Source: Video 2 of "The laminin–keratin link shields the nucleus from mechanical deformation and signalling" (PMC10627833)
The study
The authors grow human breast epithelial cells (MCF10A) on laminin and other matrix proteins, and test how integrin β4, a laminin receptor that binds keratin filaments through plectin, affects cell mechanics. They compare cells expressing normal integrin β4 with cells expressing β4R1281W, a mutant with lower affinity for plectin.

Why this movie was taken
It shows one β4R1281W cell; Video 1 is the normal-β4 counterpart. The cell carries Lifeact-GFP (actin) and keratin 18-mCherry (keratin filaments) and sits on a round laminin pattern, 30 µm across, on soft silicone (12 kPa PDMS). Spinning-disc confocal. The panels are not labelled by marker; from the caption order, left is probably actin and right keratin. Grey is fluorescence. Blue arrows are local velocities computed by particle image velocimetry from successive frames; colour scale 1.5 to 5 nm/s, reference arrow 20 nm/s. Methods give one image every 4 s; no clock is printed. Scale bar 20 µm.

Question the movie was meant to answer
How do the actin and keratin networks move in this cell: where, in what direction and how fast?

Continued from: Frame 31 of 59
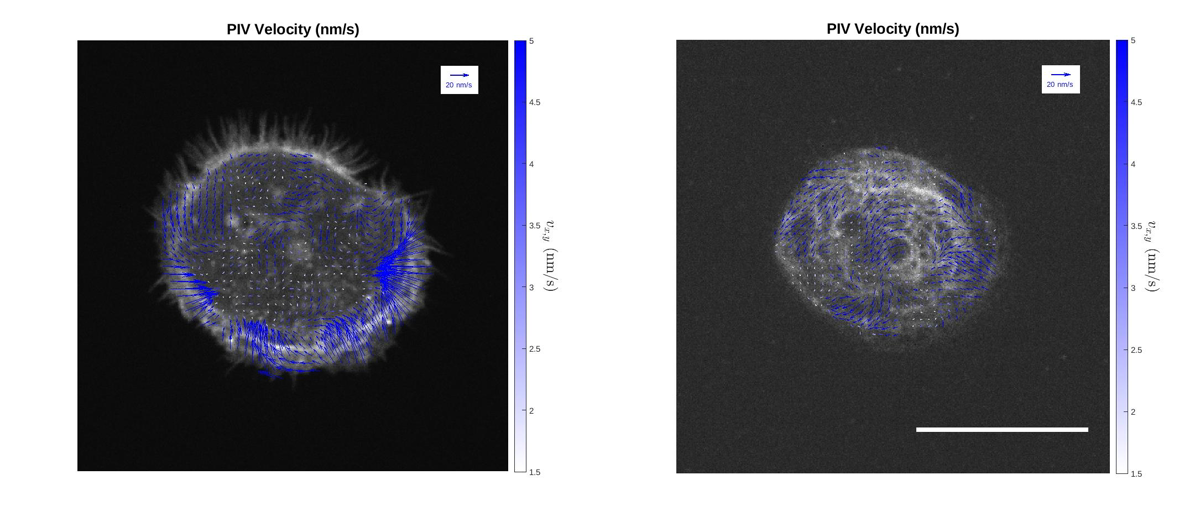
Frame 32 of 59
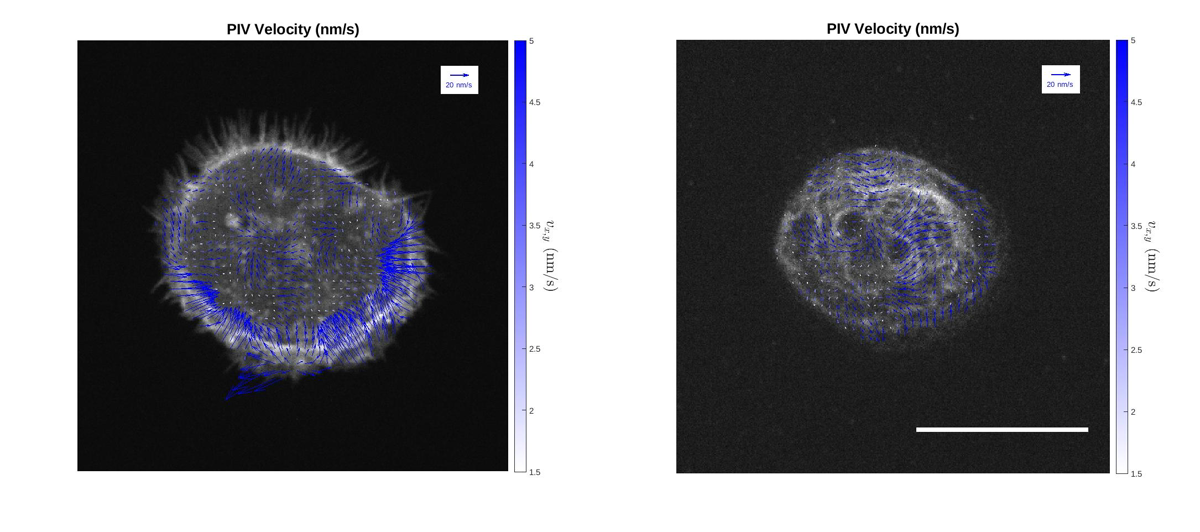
The lamella keeps its actin treadmill running, and the inflow holds at its established sites. Over these 4 s the streams on both side flanks persist, with the shoulder-side one spreading along the margin, while two fast zones remain either side of a slower middle at the inner edge. Such persistence fits lasting local differences in myosin pull or adhesion grip. At the lamella tip, vectors swing from tangential to long and outward as the faint outline gains more than half a micrometre, so a burst of protrusion, or an unfolding ruffle, is probably beginning. Their length is uncertain because they run past the visible actin. The shoulder flank meanwhile edges back under its inward stream.

Keratin beside the shoulder flank quietens although actin there stays fast, which weakens the possible coupling I raised last time. Keratin motion reappears in the upper arcs and around the central gaps. Central actin, nearly still before, also moves now, perhaps from a brief shift of the cell body. The bundles keep their arrangement, and a single interval of motion this slow could still be noise.

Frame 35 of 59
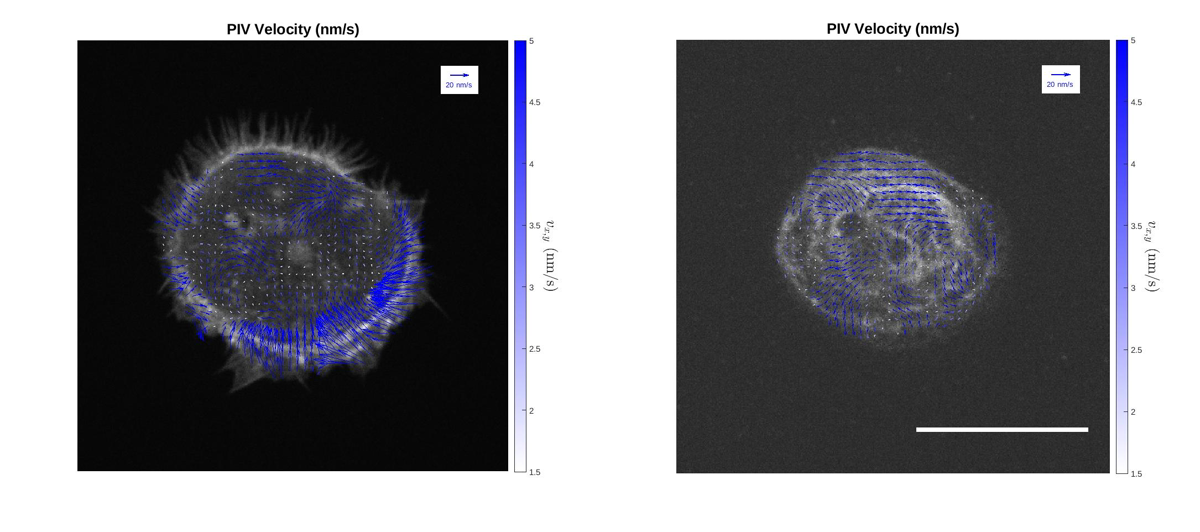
The lamella keeps its actin treadmill running while the cell edge moves in opposite directions at two places. At the tip, the new lobe extends into a point, mostly midway, and is roughly 2 µm beyond the earlier edge by the end. Edge assembly probably outran inflow there, or a thin ruffle unfolded; long outward vectors persist one more interval as it grows. The shoulder flank, by contrast, withdraws by about 1 µm over these 12 s. Fast inward flow runs along this same margin, so retrograde flow there probably exceeds assembly.

Behind the lobe, convergence tightens briefly where lamella meets shoulder flank, then shifts up that flank as inflow fills the formerly slower middle. Bright arcs there line up with the margin, perhaps as myosin gathers filaments. Inflow on the opposite flank weakens, so that stream was less lasting than I suggested.

Keratin motion on the shoulder side spreads out and slows, then streams along the upper arcs. Actin beneath that margin also moves along it, so a shared shift is possible, but it lasts one interval and the main bundles keep their arrangement.

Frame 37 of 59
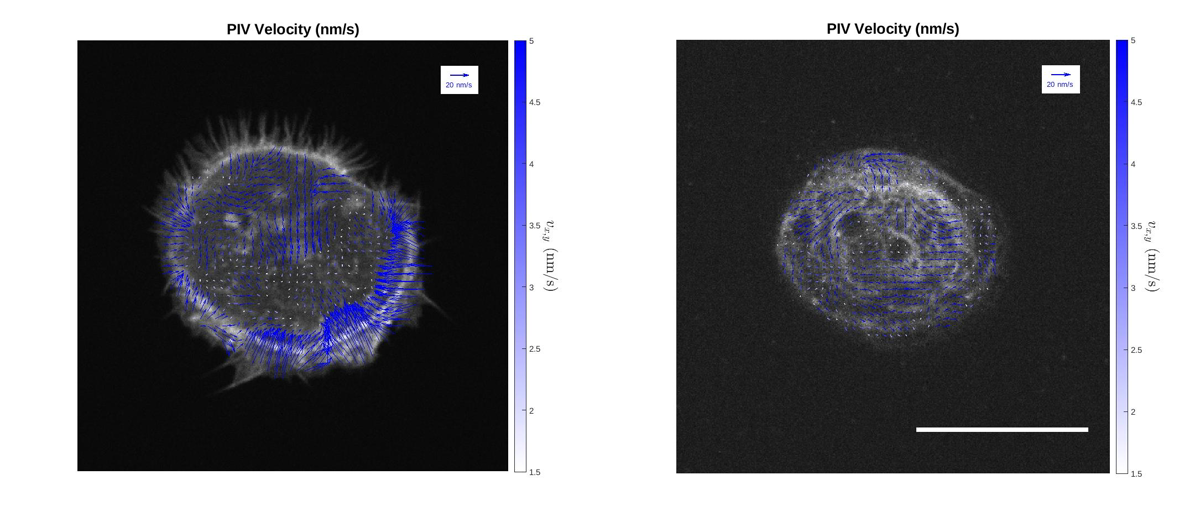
The lamella keeps its actin treadmill running, but over these 8 s the inflow goes from a nearly continuous band back to separate streams. By the end, one occupies the inner edge, a tight fan converges where lamella meets shoulder flank, and a third points inward along that flank. Their return to familiar sites again favours lasting local differences in myosin pull or adhesion grip. The pointed lobe at the lamella tip stays out, so edge assembly there roughly keeps pace with inflow. The shoulder flank keeps withdrawing, by another few tenths of a micrometre, just where the third stream runs inward, so inflow still exceeds assembly there.

Keratin's stream along the upper arcs turns oblique across the upper cage, then breaks up, leaving slow sideways motion through the centre and lamella-facing half. Central and upper actin meanwhile begins moving roughly across that direction, while actin nearer the lamella stays slow. This weakens the shared shift I suggested last time. Beneath these changing patches the mesh has crept about 0.3 µm from its starting place, toward the shoulder flank and slightly toward the lamella, while keeping its arcs and gaps.

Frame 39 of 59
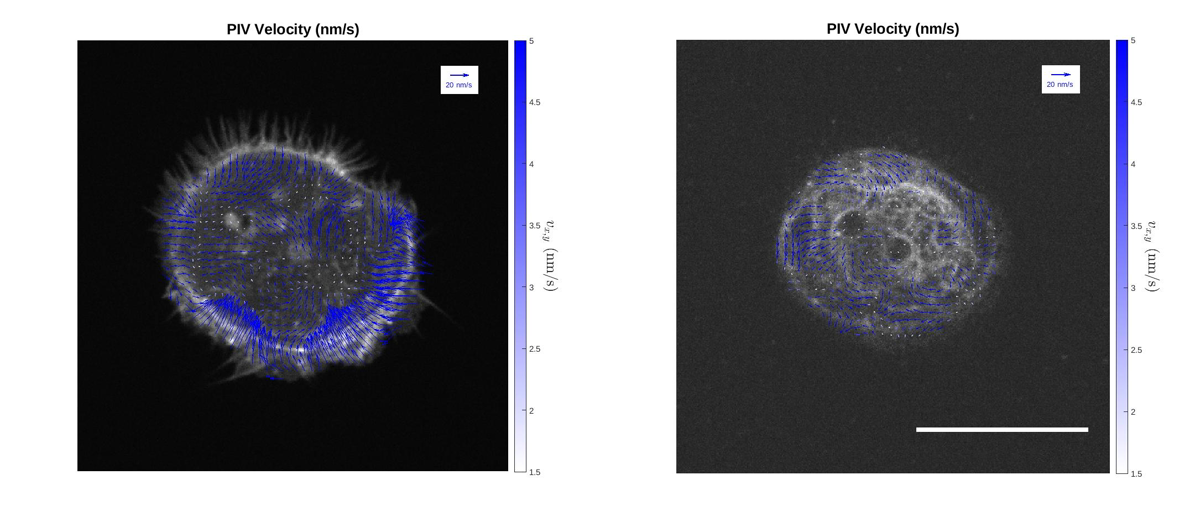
The lamella keeps its actin treadmill running, and its fastest inflow divides between two sites. Over these 8 s the fan where lamella meets shoulder flank first tightens to a sharp focus, then relaxes, while the inner-edge stream shifts toward the opposite flank and intensifies. That leaves two strong convergent streams either side of a slower middle, where a bright arc persists. The arc may be a bundle locally braked by adhesions, with faster myosin-driven flow beside it. The tip lobe now begins to shrink, losing about half a micrometre, and the shoulder flank also continues to withdraw, so inflow exceeds assembly at both.

Keratin briefly swirls across most of its cage, then its centre falls nearly still, leaving slow motion around the periphery. Actin over part of that quiet centre is still moving, again arguing against tight coupling from moment to moment. Over the longer term the cage has shifted: its end on the opposite flank has moved inward by nearly half a micrometre since the start and its centre by about 0.3 µm, with the same gaps and arcs still recognisable.

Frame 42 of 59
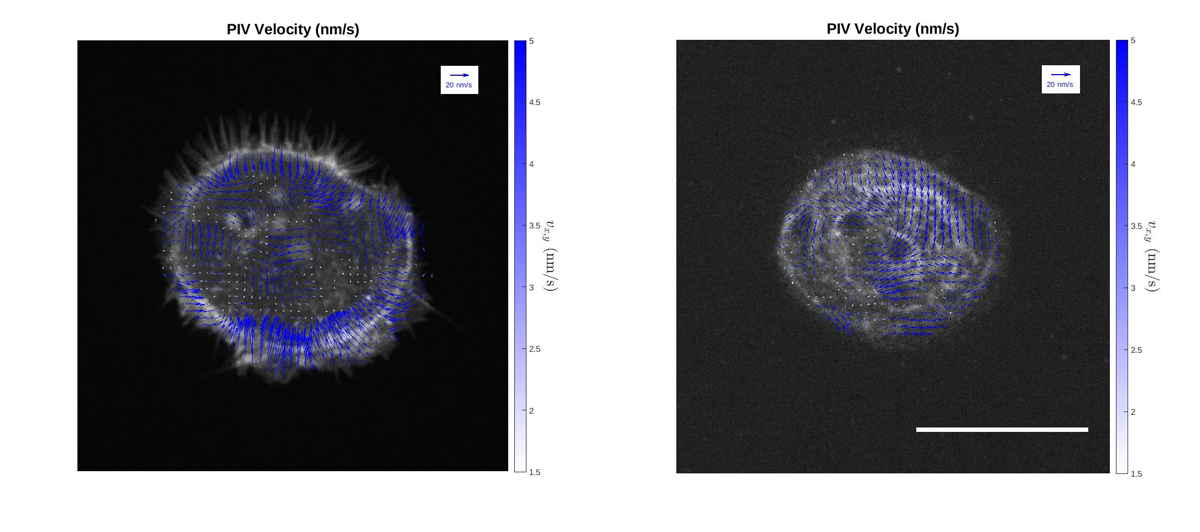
The lamella keeps its actin treadmill running, but its fastest inflow moves into the formerly slow middle. Over these 12 s the stream toward the opposite flank fades first, the shoulder-side fan persists, and strong inward flow then builds across the bright arc. If adhesions were braking that arc, as I suggested, the brake was temporary; a brief local rise in myosin pull would also fit. The tip lobe fills with brighter actin while its outline barely advances, consistent with new assembly being balanced by inflow. The shoulder flank finishes a withdrawal of about 2 µm lasting nearly a minute, leaving its edge close against a bright rim. Inward flow also becomes denser along the spiked margin opposite, so retrograde flow is not confined to the lamella.

Keratin resumes broad motion, and its upper and shoulder-side parts keep moving through all three intervals, longer than most earlier patches, though with shifting direction. Some lies near the strengthening upper actin inflow, so partial dragging is possible. The instantaneous direction remains too variable to show a stream, although the mesh as a whole stays displaced by about 0.3 µm toward the lamella and shoulder flank.

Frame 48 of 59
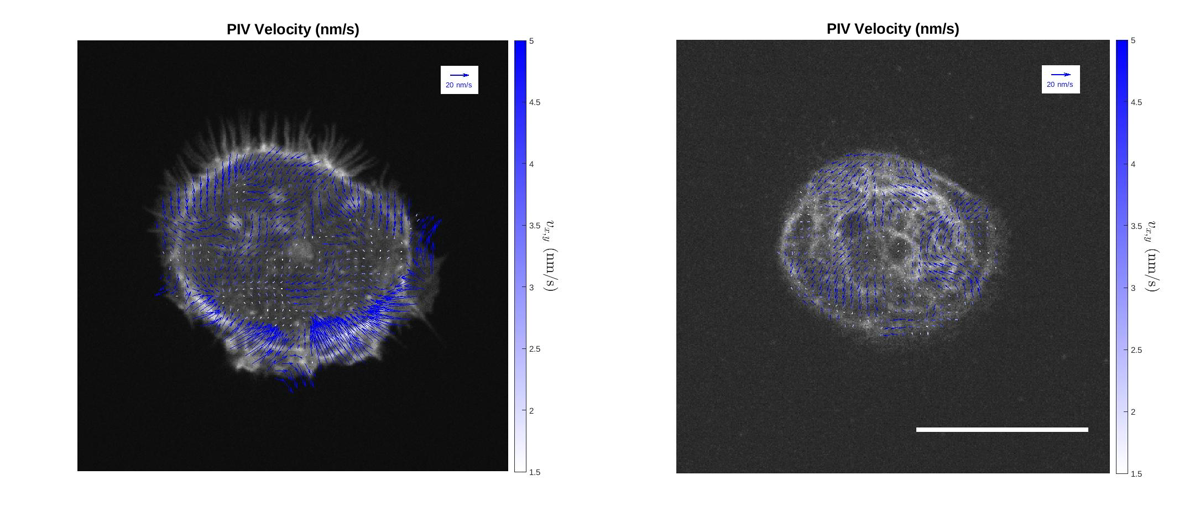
The cell reverses the withdrawal of its shoulder flank and opens a new protrusive front there, between shoulder and lamella. A faint actin veil appears midway through these 24 s and spreads about 2 µm beyond the former edge. It advances at over 100 nm/s, several times the speed of the inward vectors, so rapid branched-actin assembly is plausible, though a ruffle unfolding into focus could also do it. Outward vectors appear there before the veil is obvious, so they probably catch the first faint protrusion, although their lengths and later tangential swing remain unreliable.

The lamella's inflow narrows from the formerly slow middle to a sharp focus, then divides into two strong convergent streams with a gap between. The middle surge was therefore brief, and the inflow at the spiked margin also faded before partly returning.

Keratin does not visibly enter the veil. Its slow patches relocate almost every interval while arcs and gaps persist, so it shows no directed response to this protrusion.

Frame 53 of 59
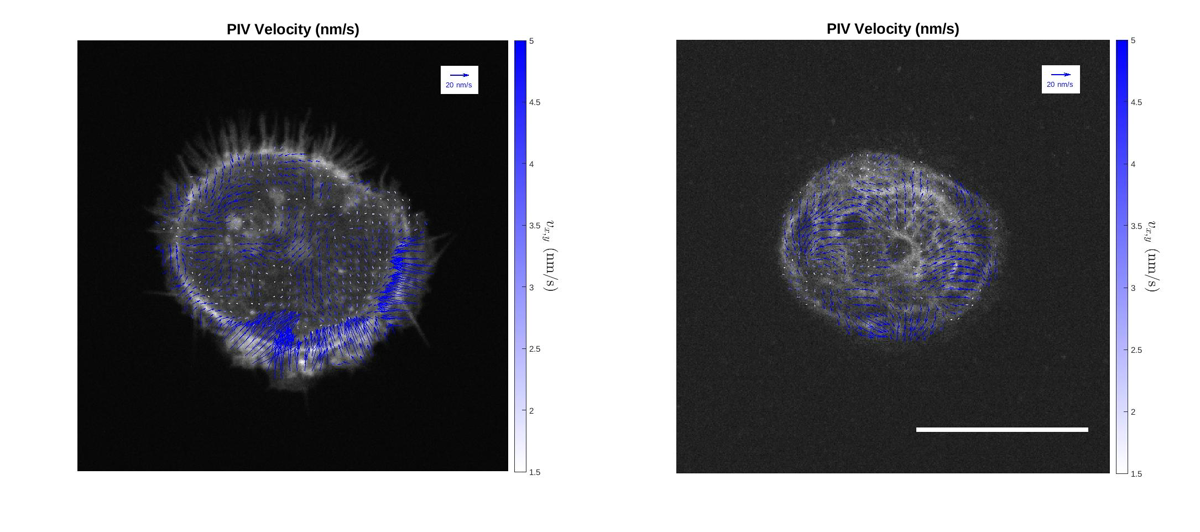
The new front on the shoulder flank splits in behaviour: its upper part keeps spreading while its lower part switches to carrying actin inward. The upper part gains a further 1 µm or more and then stalls, as outward vectors swing tangential and vanish. Below it, a dense inward stream appears within about 12 s and persists as the edge gives back up to 1 µm. This suggests that the veil's actin has joined the retrograde flow, probably through myosin pull or membrane back-pressure.

The lamella tip meanwhile opens its own faint veil, about 2 µm long, again preceded by outward vectors. It then stalls and partly shrinks as the actin behind it brightens, consistent with renewed inflow or a folding ruffle. Inflow fills the gap between the two earlier streams, then gathers into one sharp focus near mid-lamella that lasts three intervals. The focus at the shoulder junction disperses, so it was less fixed than I suggested.

Keratin does not visibly enter either veil. Its motion ends broad, including beside the new inward stream, but patches keep changing direction, so coupling from one interval to the next remains unshown. The cage as a whole keeps creeping, its centre now about 0.4 µm from where it began.

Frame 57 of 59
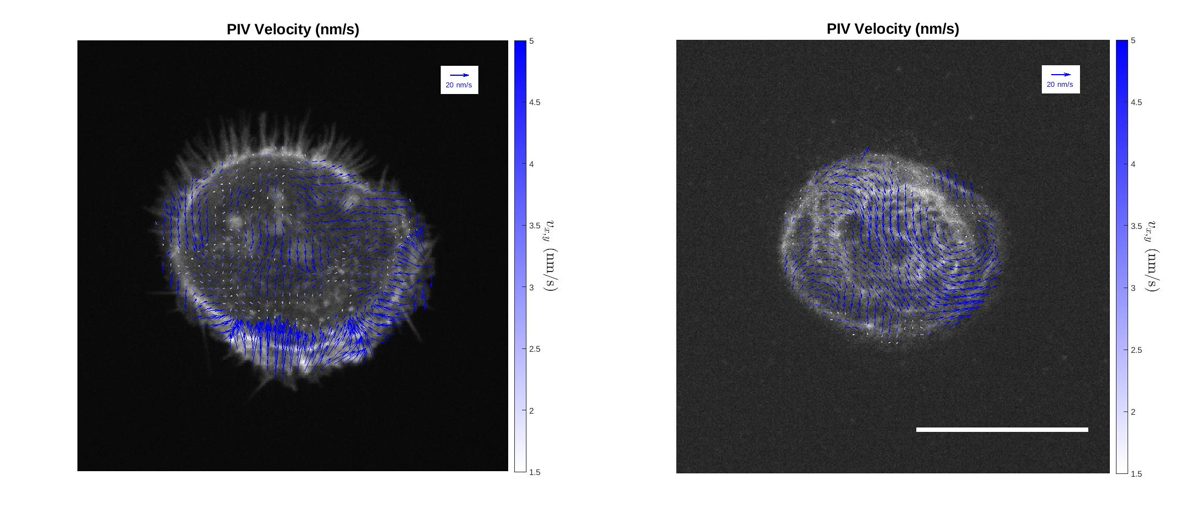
The shoulder-flank front first gives a little more ground, then recovers it. Its inward stream holds for roughly three intervals of these 16 s as the lower veil retreats by nearly half a micrometre; the stream then thins and splays, outward and tangential vectors return above it, and the edge regains about the same distance. Assembly and retrograde flow there are therefore close to balance, with the lead changing hands within seconds. The lamella tip retreats more clearly: its veil shrinks toward short spikes, consistent with inflow exceeding assembly or a ruffle folding back.

Along the inner edge, the sharp mid-lamella focus spreads into a continuous band, regathers briefly at the shoulder junction, then strengthens on the side toward the opposite flank. Inflow thus persists while its strongest pull moves.

Keratin falls quiet, then moves across most of its cage over the last two intervals. Central actin moves along a similar axis then, so brief shared motion is possible, although two intervals cannot establish coupling. Keratin still does not visibly enter the veils.

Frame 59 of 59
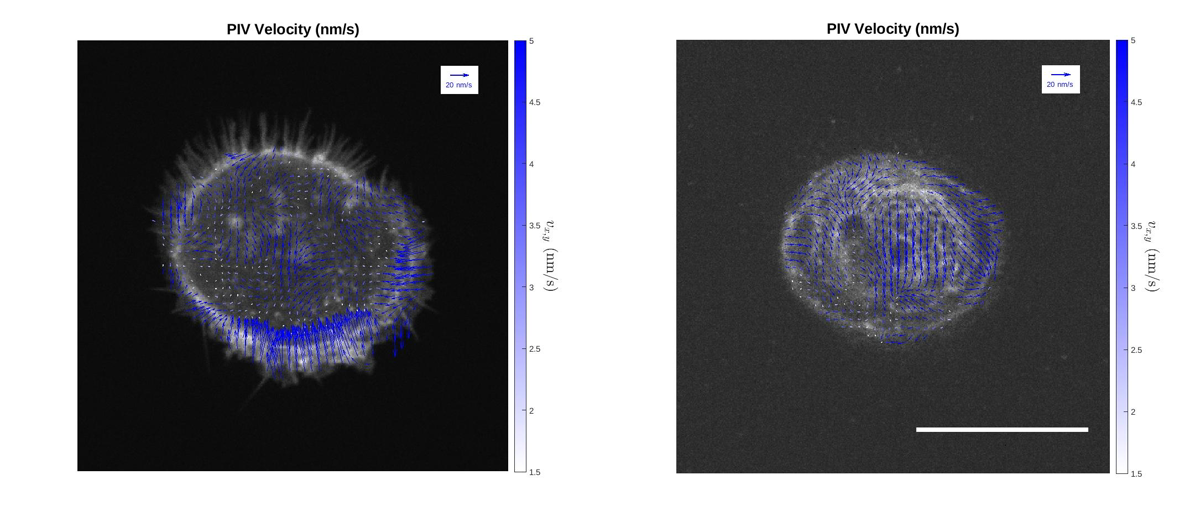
The lamella ends as it began, feeding actin inward. Over these last 8 s its two separate inflow zones join into one dense band along the inner edge, fitting sustained edge assembly and myosin pull whose strongest site keeps moving. The shoulder-flank front again gains a compact inward stream as its outline holds, so its renewed push was brief.

Keratin swings from a stream across the upper cage, roughly parallel to the lamella edge, to motion perpendicular to it through the centre. Central actin also moves in both intervals, so a brief shared shift is possible.

Over nearly 4 min, then, actin shows persistent, inward peripheral flow, while keratin motion changes direction from one interval to the next yet adds up to a slow net creep. The centre of the mesh ends about 0.5 µm nearer the lamella and shoulder flank, and its end on the opposite flank has moved inward about 0.8 µm under a nearly fixed cell outline. That is 2–4 nm/s. On the opposite flank the creep runs with inward transport; near the lamella it runs against the actin flow, so simple drag by the lamella does not explain it. Weak β4–plectin binding may leave the cage free to shift, but only many cells of both genotypes can test that.

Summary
The cell runs an actin treadmill. Filaments probably assemble at the margin and are carried inward by myosin II pull and membrane back-pressure, while adhesions resist. Inward flow is present from 0 to 232 s, strongest in the lamella, and it slows sharply at the cell body. Its fastest sites split, merge and move along the inner edge and shoulder flank.

The margin pushes and withdraws in sectors. The shoulder gains about 1 µm by 20 s. A tip veil grows by 64 s and retreats by 84 s, while side lobes grow until about 72 s and shoulder-side lobes follow by 96 s. A tip lobe appears by 136 s and shrinks from about 148 s. The shoulder flank withdraws about 2 µm between roughly 108 and 164 s, then opens a new veil by 188 s. Another tip veil forms by 200 s and shrinks by 224 s.

Keratin stays behind this zone as a cage and does not visibly enter the veils. Its slow patches change direction within seconds, but the whole mesh, with its long arc and gaps preserved, creeps about 0.5 µm toward the lamella and shoulder flank. Its end on the opposite flank moves inward about 0.8 µm. A thin keratin strand near the shoulder margin also becomes brighter relative to the cage, roughly doubling in places.

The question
Actin flows inward around much of the periphery, fastest in the lamella, with slower, shifting motion in the interior (frames 1, 17, 29, 39, 59). Lamella vectors often exceed the 20 nm/s reference, reaching roughly 25–35 nm/s. Streaks near the outer edge move in faster, about 70–110 nm/s, so the vectors probably underestimate flow there; some of these streaks are ruffles or retreating edges. Similar speeds are known in the lamellipodia of other spreading cells, with slower flow behind [PMC2535565].

Keratin moves in patches, swirls and brief streams at a few nm/s (frames 29 and 59), with no fast peripheral band. Single steps of 10–20 nm are near the noise, but over the movie they leave a coherent drift of 2–4 nm/s, measured against fixed specks outside the cell. In carcinoma cells, keratin moves inward with or without plectin, and is slowest when β4-containing adhesions are present [PMC4805305]. Moment-to-moment overlap with actin is inconsistent, so coupling is unshown. In the normal-β4 cell of Video 1 the keratin mesh shifts about 0.16 µm over the same number of frames, against 0.48 µm here (medians). That fits a weaker anchor, but two cells cannot establish what R1281W changes.

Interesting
1. Marginal veils advance and retreat over tens of seconds, sometimes faster than 100 nm/s, and protrusion tends to pass from one sector to another. This could reflect pulses of Arp2/3-driven assembly against steady retrograde flow. I am sure of the outline changes, less so of the mechanism, because ruffles could look similar. Faster volumetric imaging with a membrane marker, and CK-666 to inhibit Arp2/3, would test it.

2. The keratin cage shifts relative to the nearly fixed actin outline on the opposite flank. Loss of anchorage, nuclear movement or uneven pull could cause this. I am confident of the shift, not of its cause. Tracking a nuclear marker with both networks in many cells of both genotypes, with acute blebbistatin treatment, would test it.

3. The central round keratin gap coincides throughout with a patch where actin is about 1.5 times brighter than around it. A second gap lies close to a dark actin hole that is clear only in the middle of the movie (frames 29 and 39). The first may be an actin-rich structure that excludes keratin, the second a vacuole or macropinosome. I am confident of the central match, not of its identity, and less sure of the second. Fluorescent dextran uptake and z-stacks would test both.

